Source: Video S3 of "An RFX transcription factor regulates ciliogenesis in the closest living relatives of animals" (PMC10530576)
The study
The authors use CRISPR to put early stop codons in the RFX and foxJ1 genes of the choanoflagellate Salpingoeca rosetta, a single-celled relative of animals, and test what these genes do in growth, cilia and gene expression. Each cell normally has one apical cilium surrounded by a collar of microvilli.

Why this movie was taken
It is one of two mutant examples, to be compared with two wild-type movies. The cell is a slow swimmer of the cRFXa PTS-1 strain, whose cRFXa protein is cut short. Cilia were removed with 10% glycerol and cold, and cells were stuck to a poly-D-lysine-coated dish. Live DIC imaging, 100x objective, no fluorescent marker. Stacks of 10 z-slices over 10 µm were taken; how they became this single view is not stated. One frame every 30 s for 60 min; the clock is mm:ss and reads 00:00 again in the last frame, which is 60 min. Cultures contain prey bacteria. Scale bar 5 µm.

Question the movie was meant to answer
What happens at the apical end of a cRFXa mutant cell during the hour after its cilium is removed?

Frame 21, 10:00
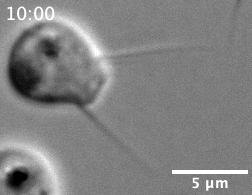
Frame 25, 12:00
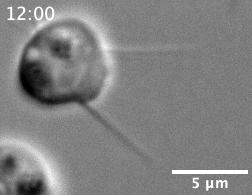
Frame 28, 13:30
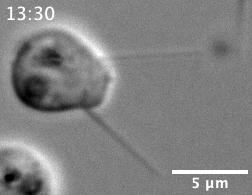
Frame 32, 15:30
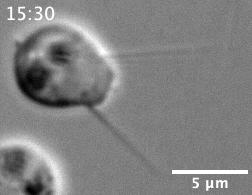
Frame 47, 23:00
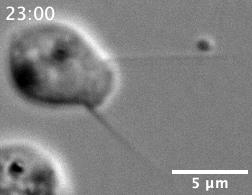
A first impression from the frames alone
One apical site repeatedly makes and loses lumps before the lasting cilium rises there. Frames show short-lived rounded or lumpy bodies of about 1-2 µm at 08:30, 16:30, 22:30, 25:30 and 30:00, each gone within about two minutes, with smaller knobs between them. The last three begin as a fine projection that thickens instead of lengthening. The lasting cilium then emerges at about the same place. Return to one site argues against chance contact by bacteria. Inference: these could be aborted ciliary starts in which membrane and cargo accumulate without a stable axoneme. Blebs, ruffles or expelled waste (PMC4012994) could look the same. The notes report a similar stub-to-mass sequence in the other mutant movie and none interrupting regrowth in the wild-type movies.

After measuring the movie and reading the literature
Regrowing cilium repeatedly collapses at its base
After losing its cilium, the mutant cell repeatedly makes a small lump at the very spot where a new cilium later grows, which matches the failed, reabsorbed cilia that the source paper itself names, draws, pictures and counts.

No label is present, so whether axonemal tubulin sits inside the lumps cannot be tested here; what follows is shape, place and timing in one cell, with three comparison movies.

The lumps are real. All five listed bodies are there, at frames 17-19, 33-34, 46, 52 and 60-62. A strip just outside the apical edge reaches 14-22 grey levels of spread at these times; no lump-free frame exceeds 8.0, and those higher values come from registration slip. All five centres lie within 0.10-0.45 µm of the stub that later emerges, on a face about 2.9 µm long. A stub before the lump is clear in two, faint in one and unseen in two.

A larger event tells what they probably are. The cilium that emerges at 32:30 is not the lasting one. It reaches about 4 µm; at 41:30 its base thickens, it folds and shrinks, by 44:00 it is gone, and a new stub starts at 44:30 at about the same place. So this cell does take back a true cilium through a lumpy stage. In the second mutant cell a stub becomes a ball and disappears near 18:30-21:30, and longer cilia fold and vanish three times. Aborted ciliary starts are therefore the best reading, about 0.9. A bleb unrelated to the cilium cannot be excluded for lumps with no visible stub. Egestion is known in this species but does not predict a stub first.

Wild type differs in degree. Neither wild-type movie shows a lump interrupting first regrowth in the frames viewed, but in S2 a long cilium later knots at its base, is lost from view and is short again. A focus shift makes this probable, not certain. Two cells per genotype cannot establish a rate.

The source paper already does. Its abstract names collapse and resorption of nascent cilia; it cites this movie and counts 6.24 collapses per mutant cell per hour against 1.00 in wild type. Figure 2D draws the balled cilium and the return to growth, and 2F shows stub, ball and bare apex. Figure S2, which shows the same assay in other strains, plots only completed regeneration. Regrowth near the old site after retraction under confinement is known in S. rosetta, and fold-and-fuse internalisation is known in Naegleria.

What is left is small: position, rhythm and a hint of folding at the base, whose cause is untested. The finding is correct, and it is the paper's own result.

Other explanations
1. Membrane bleb or actin ruffle unrelated to the cilium, about 0.07. For: round, fast, unlabelled, no stub seen for f18 and f34. Against: 5 of 5 at the ciliary site; stub first in 2-3; a visible cilium passes through a lumpy stage. Cannot be excluded for individual lumps.
2. Egested waste, about 0.02. For: S. rosetta egests from inside the collar (PMC4012994). Against: stub first in some, and lumps vanish in place. But the reported waste is carried off by the ciliary current, which this cell lacks, so that comparison is weak.
3. Bacteria touching the apex, under 0.01. Against: same spot five times, attached, no matching rods.
4. Focus or projection artefact, under 0.01 for the lumps: the control patch is quiet at the five peaks. It stays a real concern for the S2 wild-type event.

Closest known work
Nearest: PMC10530576 (source, opened): same event, genotype and movie, quantified. Left over: intervals, sub-micron return, and the folding geometry, which the passages read do not describe.
PMC7895527 (passages opened): S. rosetta retracts its flagellum under confinement and regrows it close to the original place; same site return, different trigger, not repeated failure during regrowth.
PMC11772885 (passages opened): Naegleria flagella fold onto the cell, fuse and are internalised with a bulge; it also reviews roll-up of the axoneme in a vesicle. Similar look, different lineage, full-length flagella.
PMC4012994 (passages opened): phagocytosis and egestion in S. rosetta; look-alike only.
PMC12324684 (search abstract only): CCDC66-depleted mouse cilia fluctuate and disassemble more; different system.

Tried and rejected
Thresholded area as a lump score: false detections along the edge when registration slipped (f12-15, 35-37, 63-65), so pixel spread plus direct viewing was used. Lumps as mutant-only: rejected (S2 probable event; paper's 1.00 per wild-type cell). The f66 cilium as the lasting one: rejected (collapse f84-89). A stub before each of the last three lumps: narrowed to two clear, one faint. Blind automated counting in S1 and S2: not attempted, bacteria crowd the collar. Repeated frames as a cause: none found in the four movies.

